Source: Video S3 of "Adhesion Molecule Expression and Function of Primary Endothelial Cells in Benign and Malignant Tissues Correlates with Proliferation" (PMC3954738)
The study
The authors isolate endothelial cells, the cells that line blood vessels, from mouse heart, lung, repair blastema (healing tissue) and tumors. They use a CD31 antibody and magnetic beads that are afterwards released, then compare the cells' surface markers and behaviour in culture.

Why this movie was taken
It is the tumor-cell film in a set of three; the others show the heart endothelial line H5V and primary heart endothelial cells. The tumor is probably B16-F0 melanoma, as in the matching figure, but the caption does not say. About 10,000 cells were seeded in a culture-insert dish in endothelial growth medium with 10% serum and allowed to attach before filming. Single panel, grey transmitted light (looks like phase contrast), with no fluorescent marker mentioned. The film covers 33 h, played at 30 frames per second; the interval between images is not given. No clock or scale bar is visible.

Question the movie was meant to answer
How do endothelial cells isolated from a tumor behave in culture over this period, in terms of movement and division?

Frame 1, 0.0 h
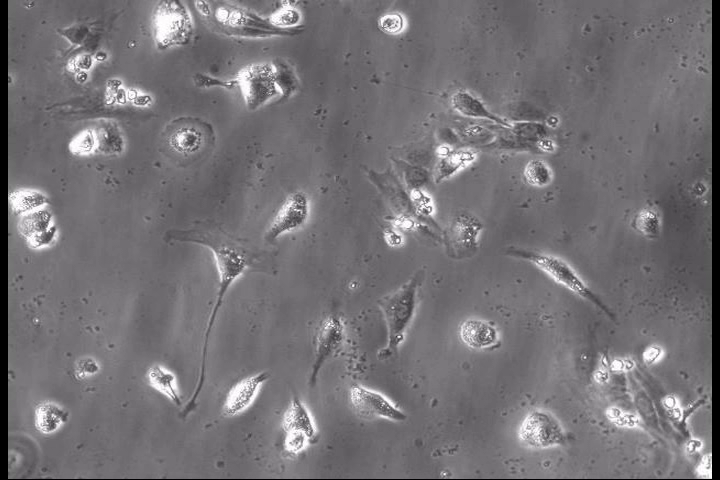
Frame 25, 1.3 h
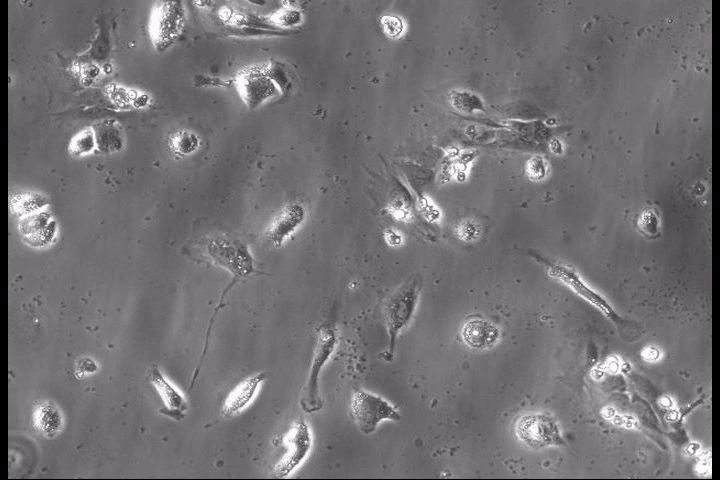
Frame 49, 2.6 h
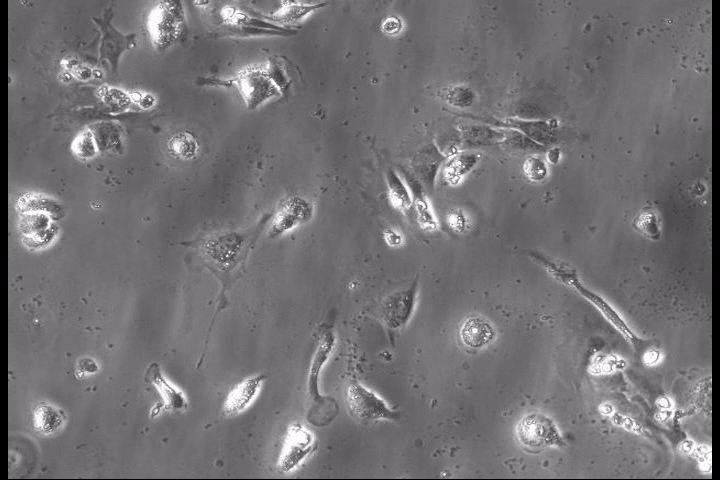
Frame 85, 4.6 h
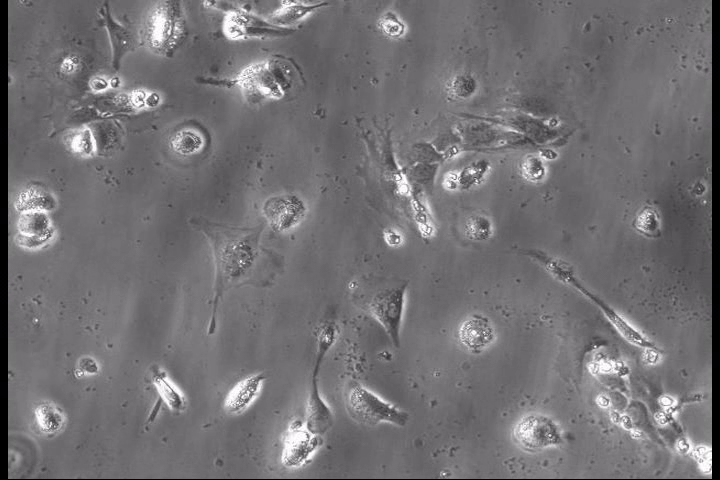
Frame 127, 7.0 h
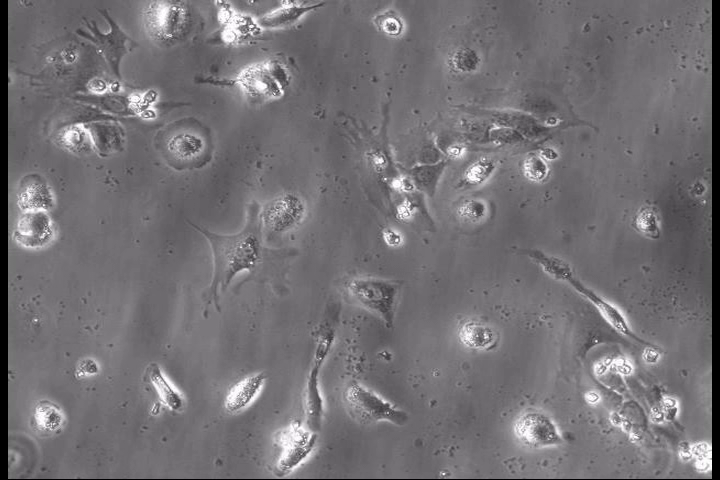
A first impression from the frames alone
One cell moves from radial pulses to a circulating lobe, then contact-facing polarity, and back to transient lobes. Seen: its skirt repeatedly spreads and collapses over the first 7 h, retractions then become shallower, the widest lobe circulates at about 9-16 h, and a lobe faces the migrating cell at about 16.4-20 h. After crossing the tail it returns to short-lived lobes by 29-32 h. Inference: adhesion strength and contact may move one actin-myosin system among pulsing, rotating and polarized modes. The cycles are slow beside the roughly 10-minute lamellipodium cycles cited in my summary, so slow adhesion or contractility feedback may set them.

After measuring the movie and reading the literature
A round cell pulses hourly, then turns one-sided
In a culture of cells isolated from a mouse tumor, one round cell spread and withdrew a thin skirt about every 70 minutes for roughly five cycles, then kept only a one-sided, swinging lobe, starting about five hours before that lobe first faced a passing neighbor.

This is one cell, about five cycles and one encounter. No molecule was measured, so all mechanism is inference.

A round granular cell in the tumor-isolate film wears a thin skirt like a fried egg. Early on the skirt spreads around the whole cell, stays out for roughly half an hour, vanishes and returns. Four onset intervals are 66-76 min and later ones are shorter. Over frames 12-117 two image signals agree on about 70 min, and none of 5,000 noise surrogates matched either. Two cruder signals were not significant, and the window was chosen after viewing. The pulses are only roughly radial: west leads east by about 13 min.

No other cell checked repeats this. Three other granular cells did not. A one-size scan ranked the target first. A three-size scan gave higher scores to two places in the H5V film, which proved to be background with drifting debris and a cell tip. Another granular cell in the same film does make one-sided lobes, so that later behavior is not peculiar to this cell.

After 6.5 h the whole-ring share of activity falls from 0.28 to about 0.05, and by 11 h the west side is nearly silent. The remaining lobe does not circulate. It swings from south to north, resets and swings back.

The contact claim is the weakest. At 12-13 h the lobe already existed and pointed directly away from the approaching neighbor (mean cosine -0.97). While the skirt abutted the neighbor it was still 60 degrees off. Only from 16.5 h did it face it (0.96). The two turned at different rates and their detrended angles correlate negatively, so facing is shown but following is not. Contact did not start the polarity; it may have steered it.

At 26 h the cell seems to capture a round body, which suggests a phagocyte. Against that, the authors found no detectable CD45 on the sorted cells, and Figure 5 shows high endothelial markers. The filmed cell has no marker, so its identity is open.

The paper uses the film for migration distance and absence of division. The nearest known work is Dictyostelium, whose cells switch modes and pulse in area every 6.5 min or so under latrunculin. What is left as new is the hour-scale rhythm and its spontaneous loss in one cultured mammalian cell. I call it a new case of a known kind. The next test is to film CD45- and CD144-labeled cells from such isolates and count how many pulse.

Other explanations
(a) Ordinary adhesion maturation after attachment, with retractions growing incomplete. For: filmed after attachment, deep pulses come early. Against: full-size skirt already at frame 1 and the ring is later lost. About 45% as a contributor; overlaps with the best explanation.

(b) Non-endothelial phagocyte such as a macrophage. For: round granular form, apparent uptake, the authors note CD31 is also on macrophages, and about 88% of tumor isolates read as CD144-positive in Fig 5B (read by eye). Against: CD45 was not detectable on separated cells (data not shown), the other endothelial markers are high, and smooth-muscle cells can engulf fragments too. Lowered to about 35%; the filmed cell carries no marker, and cells were filmed after culture, not directly after sorting. Does not explain the period.

(c) Stressed or dying cell: stays active to 33 h. About 10%.

(d) Contact-initiated polarity: timing against it. About 5%.

(e) Codec, drift or focus artefact: edge visible in single frames. Under 3% for the pulses.

(f) Chance rhythm from irregular ruffling. For: about 5 cycles, window chosen afterwards, two weaker tests not significant, intervals shorten. Against: 0 of 5,000 surrogates on two signals. About 10%.

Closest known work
Nearest: PMC6799977 (opened). Dictyostelium switch between amoeboid and keratocyte-like modes, and latrunculin-treated cells enter an oscillatory mode of repeated spreading and contraction with basal-area cycles of about 6.2-6.6 min. Same: whole-cell cycles, one-sided modes, in-cell switching. Left as new here: a mammalian primary culture, about tenfold slower, no drug; one cell only.

PMC5436877 (opened): melanoma cells with random, oscillatory or persistent lamellipodia and a Rac/Rho-adhesion model. Same: repertoire and proposed feedback. Differs: antiphase two-ended oscillation; cells sorted into classes.

PMC10014943 (opened): CHO-K1 Rac/Rho/paxillin mixed-mode oscillation model. Same: slow-fast mode switching. Differs: no ring pulse in the passages read.

PMC2581916 (opened): isotropic fibroblast spreading, periodic contractions of about 18 s, activity travelling around the edge. Differs: seconds, retractions near the resolution limit.

PMC5088226 (opened): smooth-muscle cells spread in all directions, contract up to 10 per min, engulf fragments. Relevant to identity.

Not opened, search hits only: PMC7380942, PMC9563996, PMC8666840, PMC6705860.

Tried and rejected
Body brightness as a proxy for rounding: no significant period, p 0.22-0.28. Edge-ridge map: spectral p 0.09-0.10, and contaminated by neighbor and tail from about 12.5 h; replaced by a frame-difference map with bright pixels masked, in which the dark tail is unmasked, so direction at 22-25 h is unreliable. Full circulation: rejected. Contact as the trigger: rejected on timing. Lobe following the neighbor: not shown, detrended correlation -0.43. Scan score as proof of uniqueness: weakened, because H5V background scored above the target at small radius and had to be excluded by eye. Percentiles in a check were NaN for most windows and not used.

